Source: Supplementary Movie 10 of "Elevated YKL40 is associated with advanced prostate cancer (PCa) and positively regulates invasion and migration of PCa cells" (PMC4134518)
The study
The authors change the level of YKL40 (CHI3L1), a secreted glycoprotein, in human prostate cancer cell lines and test what it does to cell behaviour in culture.

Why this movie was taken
It is one of a pair of Matrigel invasion assays on LNCaP cells, one with control cells stably expressing red fluorescent protein (RFP) and one with cells stably overexpressing YKL40 (YKL.OE). By file order this is probably the YKL.OE movie, but the file does not say so. Cells were grown on Matrigel-coated 96-well plates, scratched with a wound maker, and covered with another layer of Matrigel. Single panel, greyscale, no colour marker visible, 10× magnification, imaged in an incubator (Incucyte) every 2 h. The printed clock runs from day 0 0:00 to day 2 0:00. A scale bar in µm is at lower left; its number is hard to read (possibly 300). The paper does not explain the dark shading on either side of the wound.

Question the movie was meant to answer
Do these cells enter the Matrigel-filled wound over two days, and if so how far and in what manner?

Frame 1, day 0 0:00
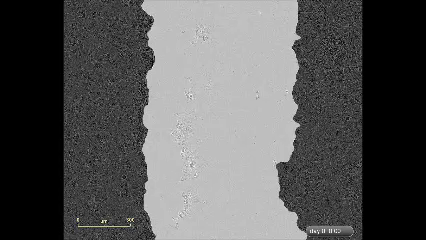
The system is two facing sheets of LNCaP prostate cancer cells, separated by a scratch and sealed under Matrigel, a basement-membrane gel rich in laminin and collagen IV. LNCaP cells come from a lymph node metastasis, yet in other work they are weakly adherent and only modestly motile and invasive. To enter this gap, a cell has to extend protrusions, grip the matrix through integrins, pull itself forward, and either loosen the gel with proteases or squeeze through it. Crowding by division could also push the margin outward. YKL40 is a secreted, chitinase-like glycoprotein without chitinase activity; in other work LNCaP xenografts stained negative for it (PMC8516773), so forced expression would give these cells something they normally make little of. The experiment asks whether these cells, probably the overexpressing line, cross that barrier.

At time zero, invasion has not had time to begin. The wound is open along its whole length, about 0.83 mm wide on average and 0.73 mm at its narrowest if the bar is 300 µm. Its margins are ragged, and one broad tongue on one side was probably left by the scratch, so it should not count as advance. The grainy patches within the gap could be leftover cells or gel irregularities. The shading follows the cell margin closely, so it is probably the software's outline of the wound at the start, and it hides individual cells behind the edge.

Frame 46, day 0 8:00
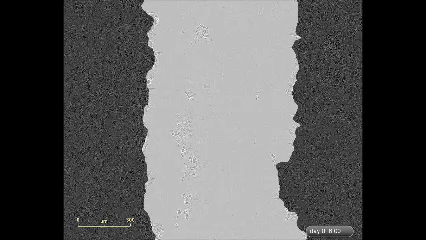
By 6 h the cells at both margins are starting to enter the gel, in scattered places rather than as a sheet. Grainy, cell-like material and a few thin projections now lie inside the gap along both margins, most clearly near the two ends of one margin and, on the other, below the old tongue and at its upper corner. A fringe is present along only about a third of the margin length and reaches a few tens of µm, about one to two cell lengths if the bar is 300 µm. Little was visible at 2 h, but small fringes appear by 4 h and become clearer afterwards. Such a delay would fit edge cells first gripping the matrix and extending actin-based protrusions, though neither is resolved here. Crowding or spreading at the edge could also contribute.

The shaded outline has not moved while cells have appeared beyond it, which supports its marking the original wound edge. The patches inside the gap stay in place, with some becoming more clumped, so they may be leftover cells rather than invaders. Most of the gap remains open.

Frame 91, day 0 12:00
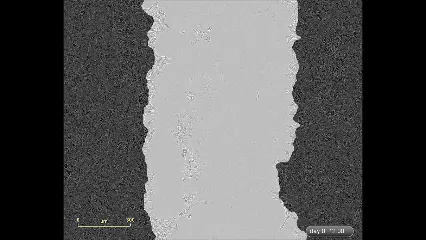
The cells are now invading along much of both margins, with some sites well ahead of others. At 6 h the fringe was patchy. By 12 h it is almost continuous on the margin facing the leftover patches and covers about two-thirds of the opposite one. Lobes of crowded cells on the first margin reach roughly 90–120 µm past the original edge, if the bar is 300 µm. The lobe at one end of that margin has gained most, about 60 µm in 6 h, and by now it meets a short chain of cells trailing from the lowest leftover patch, so part of that gain is invaders and leftover cells joining. The opposite margin keeps a thinner fringe, averaging about 25 µm.

Fine, pointed processes project into the gel, and below the old tongue a slender strand about 100 µm long angles inward, probably one elongated cell or a short file. This looks like protrusion-led, mesenchymal-type entry, with followers perhaps using the leader's path. Pushing from behind would explain the thin strands poorly, though it may help the broad lobes. Proteolysis and YKL40's contribution cannot be seen here. The main leftover patches hold their places, and most of the gap is still open.

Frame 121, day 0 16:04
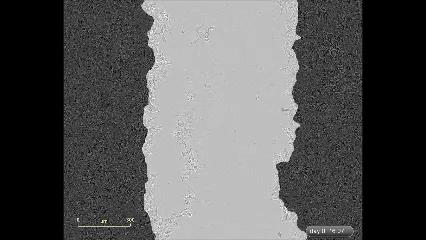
The invading cells are consolidating behind their leaders: trailing parts of the front catch up, while the most advanced tips gain little. On the margin facing the leftover patches, the large lobes still end about 100 µm into the gel, but the stretches between them have thickened and sprouted new pointed processes. The opposite margin is catching up, with fine spikes and a deeper fringe near one end and above the old tongue. Leaders may be slowed by intact matrix while followers use space already opened, though crowding from behind could also fill these bays.

The slender strand below the tongue was gone by 14:00, but a compact cell then stood where its tip had been, and by 16:04 it has moved about 30 µm farther away along the wound. The strand was therefore probably an elongated cell that let go of the margin and rounded up, the first to leave its neighbours, rather than a probe pulled back.

The leftover patches now look alive: one has become branched, with thin arms, and a chain of cells links another to the nearby lobe. Much of the gap remains open.

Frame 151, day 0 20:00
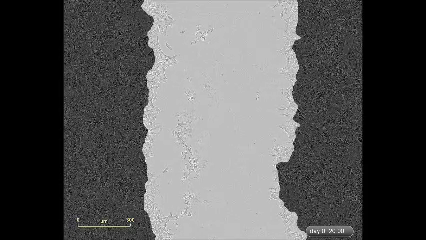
The front keeps advancing in pulses, with some groups pushing on while individual protrusions retract. On the margin facing the leftover patches, the lobe in its upper third gains roughly 30 µm, all of it by 18:00, and ends in a forked tip about 130 µm beyond the original edge, if the bar is 300 µm. The previous slowing of leaders was therefore not a general halt. Across the gap, cells above the old tongue form a thicker lobe.

Meanwhile, a pointed process midway along the first margin shortens, and a spike opposite lengthens, then withdraws. This fits protrusions probing the gel, with only some gaining enough grip to pull a cell body forward. Two elongated cells now lie apart in the gel. One sits between two lobes. The other stands farther down, just beyond where a branched process reached out from the margin at 18:00, so it probably pulled away from weakly cohesive neighbours by stretching forward and letting go. The branched patch draws its arms into a more compact cluster, which suggests contractile, living cells. Most of the gap remains uninvaded.

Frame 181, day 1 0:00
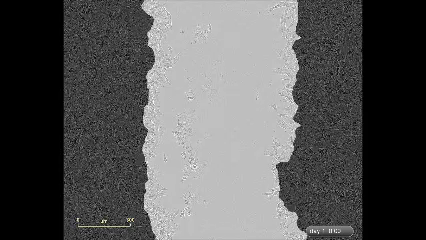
The invasion is now advancing mainly on the margin that lagged, while cells opposite mostly fill in behind their leaders. The group above the old tongue and the cells midway along that margin each extend about 30–40 µm in 4 h, if the bar is 300 µm. The tongue's lower corner sends out a branched spike, and a slender strand angles inward near one end. On the margin facing the leftover patches, the upper-third lobe gains little at its tip, but cells fill the bay beside it. The elongated cell there is no longer distinct; at 22:00 a thin strand bridged the two lobes at its place, so it probably rejoined its neighbours.

The chain of cells between the lowest patch and the nearby lobe is broken at 22:00 and has nearly re-formed by 0:00, so this connection is renewable rather than fixed.

The small object farther down the gap now looks like a single motile cell: it turns and shifts about 65 µm, roughly 16 µm/h, along the wound rather than across it. Individual cells can therefore crawl here without pushing from neighbours, and lack of persistent inward direction, rather than speed alone, may limit closure. After a day most of the gap remains open.

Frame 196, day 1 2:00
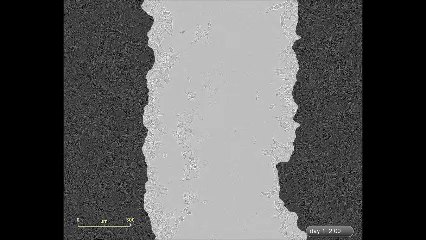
The front gains little in these two hours, and most activity is shape change in individual cells and protrusions. Opposite the leftover patches, the spike at the tongue's lower corner and the group above the tongue each reach perhaps 15–20 µm farther, if the bar is 300 µm, while the strand near one end thickens, as if a cell body were filling it. On the facing margin, the upper-third lobe becomes denser without a clear gain at its tip.

The single motile cell nearly stops, moving only about 10–15 µm, and changes from elongated to compact. It has probably lost its polarised, gripping shape for now; rounding before division is possible, but no daughters are visible. Its speed in the last note was therefore not sustained. A branched patch spreads its arms again, which suggests cycles of extension and contraction that yield little net travel.

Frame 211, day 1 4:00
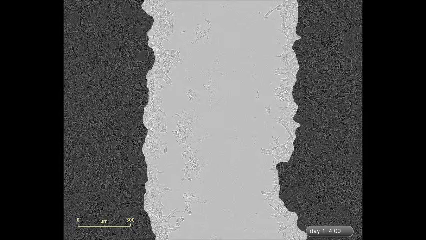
The invading cells resume a modest advance, mainly by broadening groups already ahead rather than opening new entry points. On the margin facing the leftover patches, the upper-third lobe changes from a pointed to a blunt front: its extreme tip gains perhaps 10–20 µm, if the bar is 300 µm, while cells fill in alongside it. An elongated cell stands out on its lower flank, angled into the gel. Followers are probably moving up beside leaders through opened gel, though crowding could also widen the lobe.

Opposite, the strand near one end is slender again and points more along the wound, so its earlier thickening was not a steady cell-body advance.

Small isolated cells near both margins elongate and shift about 20–30 µm, one mostly along the wound. The compact shape two hours ago therefore looks more like a pause between movements than preparation for division. The wide centre remains largely uninvaded.

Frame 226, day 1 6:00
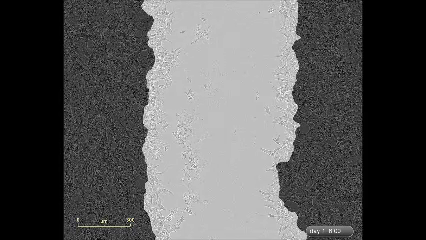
The front gains little in reach in these two hours, but cells change partners: one leaves a leftover patch and another returns to the margin. The branched patch had stretched an arm outward since early on day 1; its end is now a separate, compact cell in open gel. This shows that a leftover patch holds a cell able to crawl free. On the margin facing the patches, the single motile cell that had travelled along the wound now lies against the edge of a lobe, so its excursion ended back among neighbours rather than deeper in the gel.

The upper-third lobe goes from blunt back to pointed, with its furthest reach almost unchanged, so the blunt front at 4:00 was a passing shape, not a settled broad advance. On its lower flank, the elongated cell is no longer distinct.

Opposite, the slender strand near one end has drawn into a compact body set slightly apart from the margin, so it was probably one elongated cell that lost its stretched shape. Above the tongue, a branched process sharpens, but its tip holds its place, while new short processes sprout at the tongue's upper corner and below its lower corner. These cells seem able to extend and contract repeatedly without turning each cycle into forward movement, perhaps because grip or matrix opening is limiting. The central gap remains largely uninvaded.

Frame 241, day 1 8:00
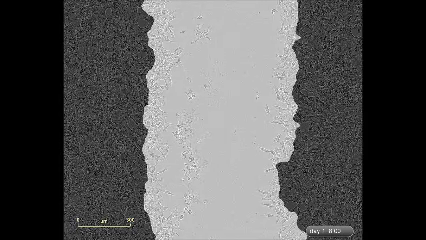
The invading cells make another small advance, about 10–20 µm at a few sites if the bar is 300 µm, again through groups already in the gel. On the margin facing the leftover patches, the upper-third lobe extends its pointed tip slightly. Lower down, a process midway along reaches about 20 µm farther. The lobes near it fill out to smoother, rounded fronts with little gain in reach. One of them has taken in the single cell that had crawled along the wound, so recruitment of strays adds to the packing there; neighbour contacts, resistance from the gel and growth in cell number could also contribute.

Opposite, a short spike near the tongue's upper corner lengthens and ends in a swelling, probably a cell body moving out along it, and the process above it thins with its tip gaining about 10 µm. The compact body near one end stays rounded and lies nearer the margin, so it has not escaped inward. The branched patch draws in its arms once more without travelling, while the cell it released moves about 25–30 µm farther through open gel. The centre remains largely uninvaded.

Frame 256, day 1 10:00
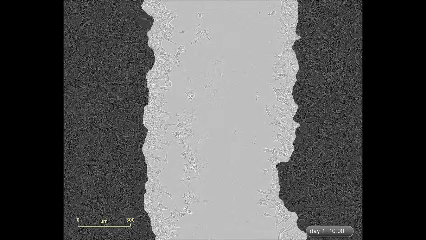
The invading cells gain a little and begin to shed single cells. At the tongue's upper corner, the swollen end of the spike now stands apart from the margin as a separate, star-shaped cell, with only gel behind it. A leader has therefore probably carried its body out along its own protrusion and let go of its followers, as weak cohesion would allow. A second elongated body below the tongue's lower corner also looks nearly free, while cells at that corner fill in.

On the margin facing the leftover patches, the upper-third lobe reaches perhaps 10–20 µm farther, if the bar is 300 µm, and its leading cells too look more loosely joined to those behind. Lower down, the rounded lobe gains nothing and a slender process beneath it disappears. The smooth front I read as packing was therefore not a lasting advance.

A fine process now spans much of the space between this margin and a leftover patch, midway along. It may be a cell reaching toward neighbours, though whether it makes contact is unclear.

Near one end of the opposite margin the compact body stretches again, and a star-shaped cell in the gap becomes round. Losing grip or pausing would explain that; division is possible but unproven. The centre stays largely uninvaded.

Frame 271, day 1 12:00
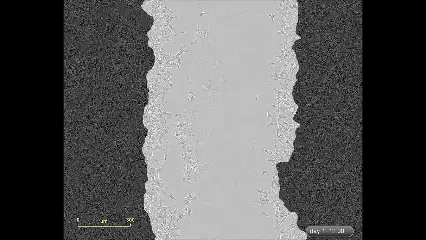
The invading cells spend this interval rearranging and re-joining more than advancing. On the margin facing the leftover patches, cells fill in behind the upper-third lobe's loosely joined leaders, and a denser chain now connects them to the margin. The loosening I described was therefore not the start of a breakaway at that site. Just below, the front gains almost nothing.

Farther down, cells border a rounded, nearly cell-free pocket behind the edge. They probably moved around that spot or pulled apart there, which would suit weakly cohesive cells; it also argues against uniform pushing from behind. The fine process toward the leftover patch is no longer distinct, so any contact did not become a lasting bridge.

Opposite, the star-shaped cell off the tongue's upper corner stays apart, so detachment there does persist. At the tongue's lower corner a fine process reaches about 30 µm beyond the earlier tips if the bar is 300 µm, the clearest inward gain. The rounded cell in the gap regains short arms with no obvious daughters, which favours a pause over division. The centre stays largely uninvaded.

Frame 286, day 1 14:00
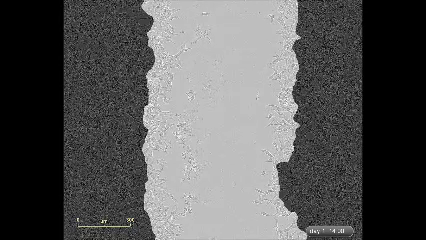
The invading cells on the margin facing the leftover patches now join up with cells already in the gap. A thin, nearly straight strand, about 180 µm long if the bar is 300 µm, runs from the upper-third lobe to the branched patch. Much of it was already in place: the lobe's chain of leaders and an arm of the patch pointed at each other two hours ago, and only the last 50 µm or so between them has closed. The lobe behind the strand has thinned, so its dense packing at 12:00 did not last; its cells have probably stretched into the strand. A straight link could form if both groups pull on and align the matrix between them, but neither tension nor firm contact can be seen.

Lower down, the cell-free pocket loses its clear border, so it was a temporary gap between loosely joined cells. Opposite, one process near the tongue's lower corner lengthens by about 15 µm while the longest does not gain, and the group in the upper third fills out with little gain. The centre remains largely uninvaded.

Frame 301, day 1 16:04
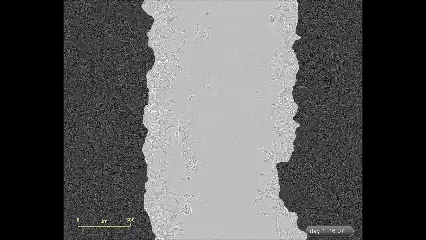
The strand that linked the upper-third lobe to the branched patch has broken or been withdrawn, so it did not become a stable path for invasion. Only a short, elongated piece remains beside the lobe, now lying more along the wound, and the patch has drawn back into a compact cluster. Tension may have outmatched grip at one end, though a simple retraction would look the same.

Midway along this margin, cells now occupy much of the formerly sparse gel before the central leftover patch, so front and patch nearly merge. Farther down, a thin, straight process runs from the front toward the lowest patch. Contact is unproven, but repeated reaching toward these patches suggests that cells or altered matrix there offer better grip than open gel.

Opposite, the branched group above the tongue thickens and reaches about 20 µm farther, if the bar is 300 µm, while the processes at its lower corner gain little. The centre remains largely uninvaded.

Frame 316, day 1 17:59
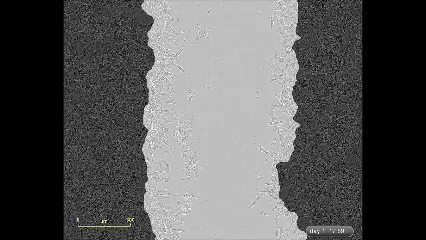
The invading cells are stretching and separating more than advancing as a front. On the margin facing the leftover patches, the remnant of the broken strand has become a straight, slender cell or pair of cells, roughly 120 µm long if the bar is 300 µm, slanting along the wound. Just below, a short elongated cell now stands apart as the cells behind it thin out, its outer end almost unmoved. It was probably left behind by retreating neighbours rather than moving away from them, as weak cohesion would allow.

Opposite, the processes at the tongue's lower corner have drawn together into one straight, slanting process that reaches about 20 µm farther, the clearest inward gain. The branched group above the tongue slims to a single pointed process, so its thickening at 16:04 was temporary. Such straight shapes suggest cells pulling against the gel, though traction cannot be seen. The fine process toward the lowest patch is less distinct, again without a lasting bridge. The centre remains largely uninvaded.

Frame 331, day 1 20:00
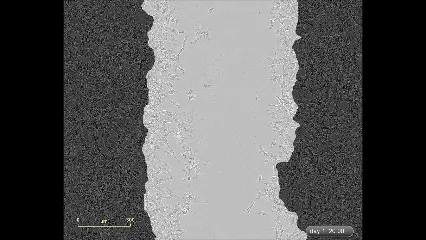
The invading cells on the margin facing the leftover patches are loosening into individuals, with little gain in overall reach. Midway along it, where short processes ran from the front two hours ago, a rounded cell or small cluster and an elongated cell now stand apart, bordered by open gel. Their outer ends lie only slightly farther in, so detachment probably reflects neighbours letting go or drawing back as much as forward crawling. The slender cell higher up stays in place but bends, and the short separate cell below it barely shifts. Separation alone therefore does not free these cells to travel inward.

Lower down, a thin process angles toward the central patch across gel that has opened between them, so their near-merger at 16:04 was not lasting. The uppermost patch spreads its arms into a star again without travelling.

Opposite, the process at the tongue's lower corner makes its largest gain in these hours, about 30 µm if the bar is 300 µm, keeping its inward direction for a second interval. Its tip now forks, as if the leader were testing two paths. The centre remains largely uninvaded.

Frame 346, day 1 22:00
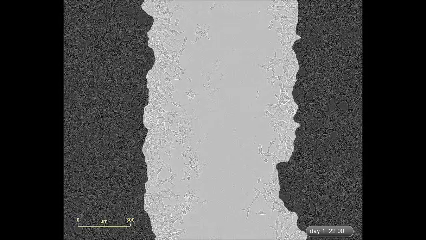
The loosened cells opposite the tongue regroup, while small inward gains continue on the other margin. Midway along the first margin, the rounded cluster that stood apart is now embedded among neighbours that have filled the surrounding gel. The elongated cell below it stays separate but barely moves. Loosening on this margin is therefore a largely reversible state, as weak, renewable contacts would allow. The slender cell higher up is less distinct, and the process toward the central patch has gone, again without a lasting bridge.

Across the gap, cells in the upper third thicken and sharpen a branched process that reaches about 10–20 µm farther, if the bar is 300 µm, and the group above the tongue becomes thicker and branched. The forked process at the tongue's lower corner slows, gaining only about 10 µm, and its stalk thins while cells fill in behind it; the leader may be meeting resistant gel or splitting its effort between two branches. Two single cells off the tongue's edge remain separate from the margin, many hours after letting go, so separation there is not reversed. The centre remains largely uninvaded.

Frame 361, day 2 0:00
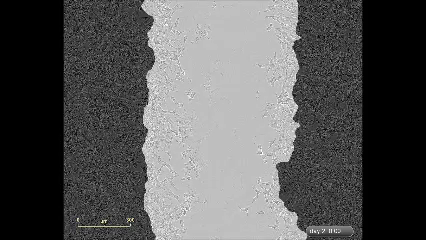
The invading cells finish two days by extending again at a few sites, without closing the wound. At the tongue's lower corner, the branched end reaches about 15–20 µm farther, if the bar is 300 µm. Its tip now resembles a small branched cell joined by a thin, nearly broken connection, probably a leader pulling away from followers. In the upper third of the same margin, the end of a branched process also stands almost apart and lies about 20 µm deeper. The outermost cells above the tongue contract from branched to compact.

Opposite, the upper-third lobe regains a pointed edge and a thin process appears midway along, while the separate elongated cell there stays nearly in place.

The furthest leader lies roughly 240 µm beyond the nearest original edge, while the patch-free margin as a whole has advanced only about 125 µm on average. Between the leader and the lowest patch about 260 µm of gel remains open; elsewhere it is mostly 350–500 µm. Invasion is therefore real but partial: loosely cohesive groups with protrusive leaders, losing much effort to retraction. Division may contribute, and attributing any of this to YKL40 requires the paired movie.

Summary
LNCaP cells invade by extending protrusions into Matrigel, presumably gripping it through integrins, then pulling their bodies forward while neighbours follow. At day 0 0:00 the wound is about 0.83 mm wide (if the bar is 300 µm) and free of invaders, apart from patches of leftover cells. Scattered entry shows by 4–6 h and covers most of both margins by 12 h, with lobes reaching about 100 µm and one already meeting leftover cells. Individual tips gain and retract from one interval to the next, yet the average edge of the patch-free margin moves in steadily, to about 25 µm at 12 h, 70 µm at 24 h, 105 µm at 36 h and 125 µm at 48 h, or nearly 3 µm/h with some slowing late. Meanwhile cells leave their neighbours: one below the tongue by 14:00 on day 0, one from the opposite margin by 20:00, which crawls along the wound and rejoins by day 1 8:00, one from a leftover patch by day 1 6:00, and others from the tongue around day 1 10:00. From day 1 14:00, cells stretch into strands, separate and regroup. By day 2 0:00 a branched leader lies roughly 240 µm from the original edge, yet about 260–500 µm stays open. Net invasion therefore reflects many extensions partly cancelled by retraction; proteolysis, traction and division are not resolved.

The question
Yes, these cells enter the gel-filled wound, but they do not close it. The movie answers entry and approximate distance clearly, and manner partly. Comparing day 0 0:00 with day 0 20:00 shows entry along both margins; day 1 8:00 and 16:04 show lobes with pointed processes; day 2 0:00 shows an average reach of about 125 µm on the patch-free margin, single leaders to about 240 µm, and an open centre. The cells move as loose groups with protrusive leaders and a few singles. Distances depend on the uncertain bar, and leftover cells inflate apparent advance on one margin. Crowding or division may contribute. Whether YKL40 drives this cannot be judged here: two neighbouring movies of the same format advance about 75–110 µm per margin by 48 h, not far below this one, but they are single wells and their identities are not stated.

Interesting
First, front cells and leftover patches repeatedly link up and let go: a chain to the lowest patch forms by day 0 12:00–16:00, breaks at 22:00 and re-forms, and a 180 µm strand to the branched patch at day 1 14:00 closes between a lobe and an arm the patch had already extended, then breaks within two hours. The patches could supply chemical cues, aligned matrix or better grip. Confidence is moderate that both partners reach, low for attraction, because the patches lie near that margin. Test: seed labelled cell islands or cell-free gel tracks at set distances, and image collagen or laminin alignment.

Second, separation from neighbours has two outcomes. On the margin facing the patches, loosened cells mostly rejoin within hours (day 1 18:00–22:00), but two cells shed from the tongue by about day 1 10:00–12:00, and one that left the branched patch by 6:00, stay single to the end. The patch cell drifts slowly through open gel, only about 7 µm/h. Confidence is moderate for the behaviour, low for the mechanism, since cells could pass at different depths. Test: E-cadherin reporter imaging in confocal stacks, with adhesion blocked or strengthened.

Third, the tongue's corners produce several leaders. The one at the lower corner gains about 110 µm from day 1 10:00 to day 2 0:00, roughly 8 µm/h and about three times the average edge, and ends nearly detached. Curved edges may favour leaders. Confidence is low, from one tongue. Test: moulded wound edges of defined curvature, with nuclear tracking and traction measurements.

